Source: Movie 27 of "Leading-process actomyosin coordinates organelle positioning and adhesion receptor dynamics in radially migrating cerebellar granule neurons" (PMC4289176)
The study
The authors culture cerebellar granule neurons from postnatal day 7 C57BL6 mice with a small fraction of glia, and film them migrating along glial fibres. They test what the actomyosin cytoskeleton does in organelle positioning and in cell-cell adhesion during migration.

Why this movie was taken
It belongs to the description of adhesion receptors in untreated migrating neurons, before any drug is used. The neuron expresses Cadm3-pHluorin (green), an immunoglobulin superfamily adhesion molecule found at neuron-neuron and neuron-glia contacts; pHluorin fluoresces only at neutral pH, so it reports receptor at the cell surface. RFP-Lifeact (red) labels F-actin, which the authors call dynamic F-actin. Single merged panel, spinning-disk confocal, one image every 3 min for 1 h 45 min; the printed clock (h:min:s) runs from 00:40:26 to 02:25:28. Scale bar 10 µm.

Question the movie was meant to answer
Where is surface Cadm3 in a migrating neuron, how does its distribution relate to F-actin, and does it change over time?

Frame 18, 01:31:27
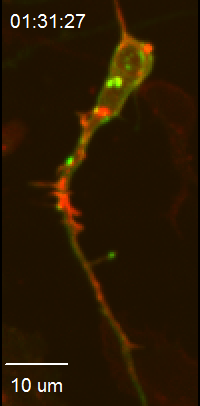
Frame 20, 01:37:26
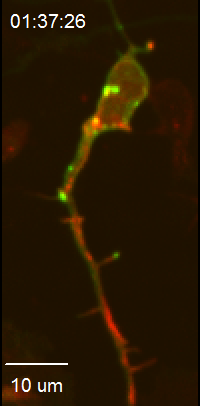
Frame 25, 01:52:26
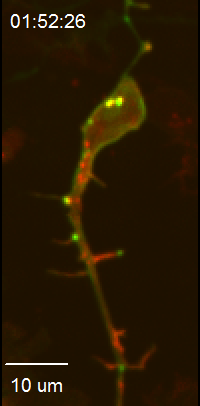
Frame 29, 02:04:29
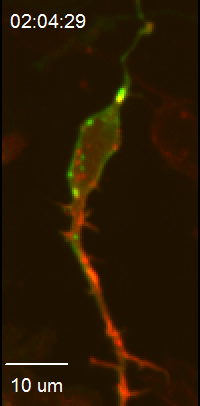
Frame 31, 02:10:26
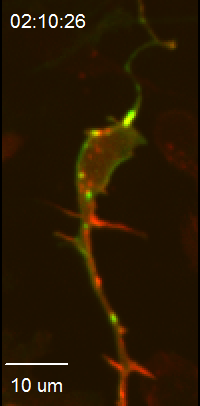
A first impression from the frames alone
A Cadm3 punctum holds its place while the soma slides past, then is dragged when Lifeact lines the rear. Seen: the punctum is near the neck corner at 19-21, nearly fixed at 22-29 while the soma advances, then marks the rear corner. At frame 31 a Lifeact band lines the rear edge and overlaps it, and from then on it travels with the cell. This resembles a full contact cycle: engage in front, hold, disengage at the rear. Inference: rear actomyosin assembly may release the contact from its partner. The Lifeact band is obvious in only one frame and the punctum keeps moving after it clears, so the link is temporal only.

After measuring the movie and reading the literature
Adhesion spot holds, then rides the cell rear
In one migrating neuron, one spot of the adhesion protein Cadm3 stays put while the cell body slides past it and then moves off with the back of the cell, starting one frame before the bright actin band that was suggested to release it.

A migrating granule neuron must hold on to its guide and later let go. The first reader followed one Cadm3 spot through what looked like both steps and suggested that actin assembling at the rear frees it. The test that would decide this, fast imaging with labelled glia and myosin, cannot be run on these movies. What follows concerns one spot in one cell.

The hold is real. From frames 22 to 29 the spot takes steps of at most 0.58 um while the rear edge of the soma advances about 6.6 um, and the kymograph shows a flat line followed by a ramp. A filopodial-tip spot stays fixed over frames 18-26, which argues against stage drift. Before frame 22 the spot cannot be told safely from its neighbours at the neck.

The departure is also real: about 1 um per frame to the end, close behind the rear edge. It begins at frame 30, when red at the spot is 99; the obvious Lifeact band, 195 at the spot, comes at frame 31. Red at the spot does not correlate with its steps.

I infer that the spot is carried by the moving rear. One measurement limits this reading. A bright Cadm3 cluster, already behind the wide rear edge, makes its largest forward move at the same frames. Simple pick-up on contact does not predict that; a shared pull or retraction of the rear would. A contraction without a bright Lifeact band therefore stays open, and an actin onset between frames 29 and 30 cannot be excluded.

Other movies do not supply a second example. Some spots hold while the soma moves in two of two usable untreated movies, but one spot rides with the soma. In the only other event where rear actin could be compared, a JAM-C spot moves with little rear actin and stops under an actin cap. Receptor, probe and interval differ, so this shows only that the order is not fixed.

The source paper already states that somata slide past Cadm3 and JAM-C adhesions before these disassemble in the trailing process, and plots this cell as a kymograph. It shows that drugs against actomyosin make adhesions static, along with the cell. I found no spot carried with the rear in the parts read. Additional file 31 was not opened.

In short, the hold is sound and published, the departure is a small single-cell addition, and release by the Lifeact band is not supported.

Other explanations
1) Rear actomyosin contraction releases or pulls the contacts (first reader's idea, widened), about 30%. For: Lifeact peaks within one frame of release, red is slightly up at frame 30, and two Cadm3 structures move together at frames 30-31. Against: the first step precedes the obvious band; speed does not change when the band clears; red at the punctum has no correlation with its steps; the cluster carries red of 143-190 from frame 22 to 30 without being a release signal; in the JAM-C movie 1 of 1 rear punctum moves y 149 to 166 with almost no rear actin (p95 27) and stays at 178-181 under an actin cap (p95 106-154). That case has another receptor, another actin probe and 5 min frames. Actin onset between frames 29 and 30 cannot be excluded.
2) The punctum is not a contact but a surface cluster or neutral vesicle, about 10%. It lies just inside the outline at frames 22-27. Against: stillness while the soma moves 6.6 um.
3) Identity switch at frames 29-31, about 5%; a faint neighbour exists at frame 31.
4) Stage drift or splice: excluded.

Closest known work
Nearest, opened by passages: PMC4289176 (source). Same cell; the soma slides past Cadm3 and JAM-C adhesions. What is left as new is one punctum that is carried on with the soma rear, in one cell.
PMC3062553, opened by passages: migrating SVZa neurons; adhesion release by clathrin/dynamin endocytosis ahead of the soma. Same question; different adhesion molecules and mechanism.
PMC3522601, opened by passages: Schwann cells; myosin II front-rear balance moves the soma; no adhesion puncta followed in the passages read.
PMC11217342, search abstract only: focal adhesions slide after a local actomyosin increase.
PMC8610420, search abstract only: front-formed adhesions stay stationary in moving epithelial cells.

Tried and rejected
Against my own reading: (a) the bright cluster moves at the same frames 30-31 although already behind the wide rear edge, so simple pick-up on contact is weakened; my first version also said this cluster held still, but its centroid creeps from y 82 to 104 over frames 18-28. (b) Red at the punctum and rear cortex is slightly up at frame 30. (c) In the Cadm3/UTRCH movie a punctum rides with the soma, y 151 to 233 over frames 7-15, so holding is not universal. (d) A left-side neighbour creeps about 10 px over frames 18-28; it is a cell, not a fixed landmark, and the tip punctum is steady.
Rejected: background registration (neighbours move); soma centroid (mask merges with the leading process); red-dot landmark (hops between objects); drug movies and intensity-plot movie as release tests. A second punctum near y 192-200, frames 20-31, shifts sideways from x 62 to 98 as it joins the soma, so it is not counted as a second hold.

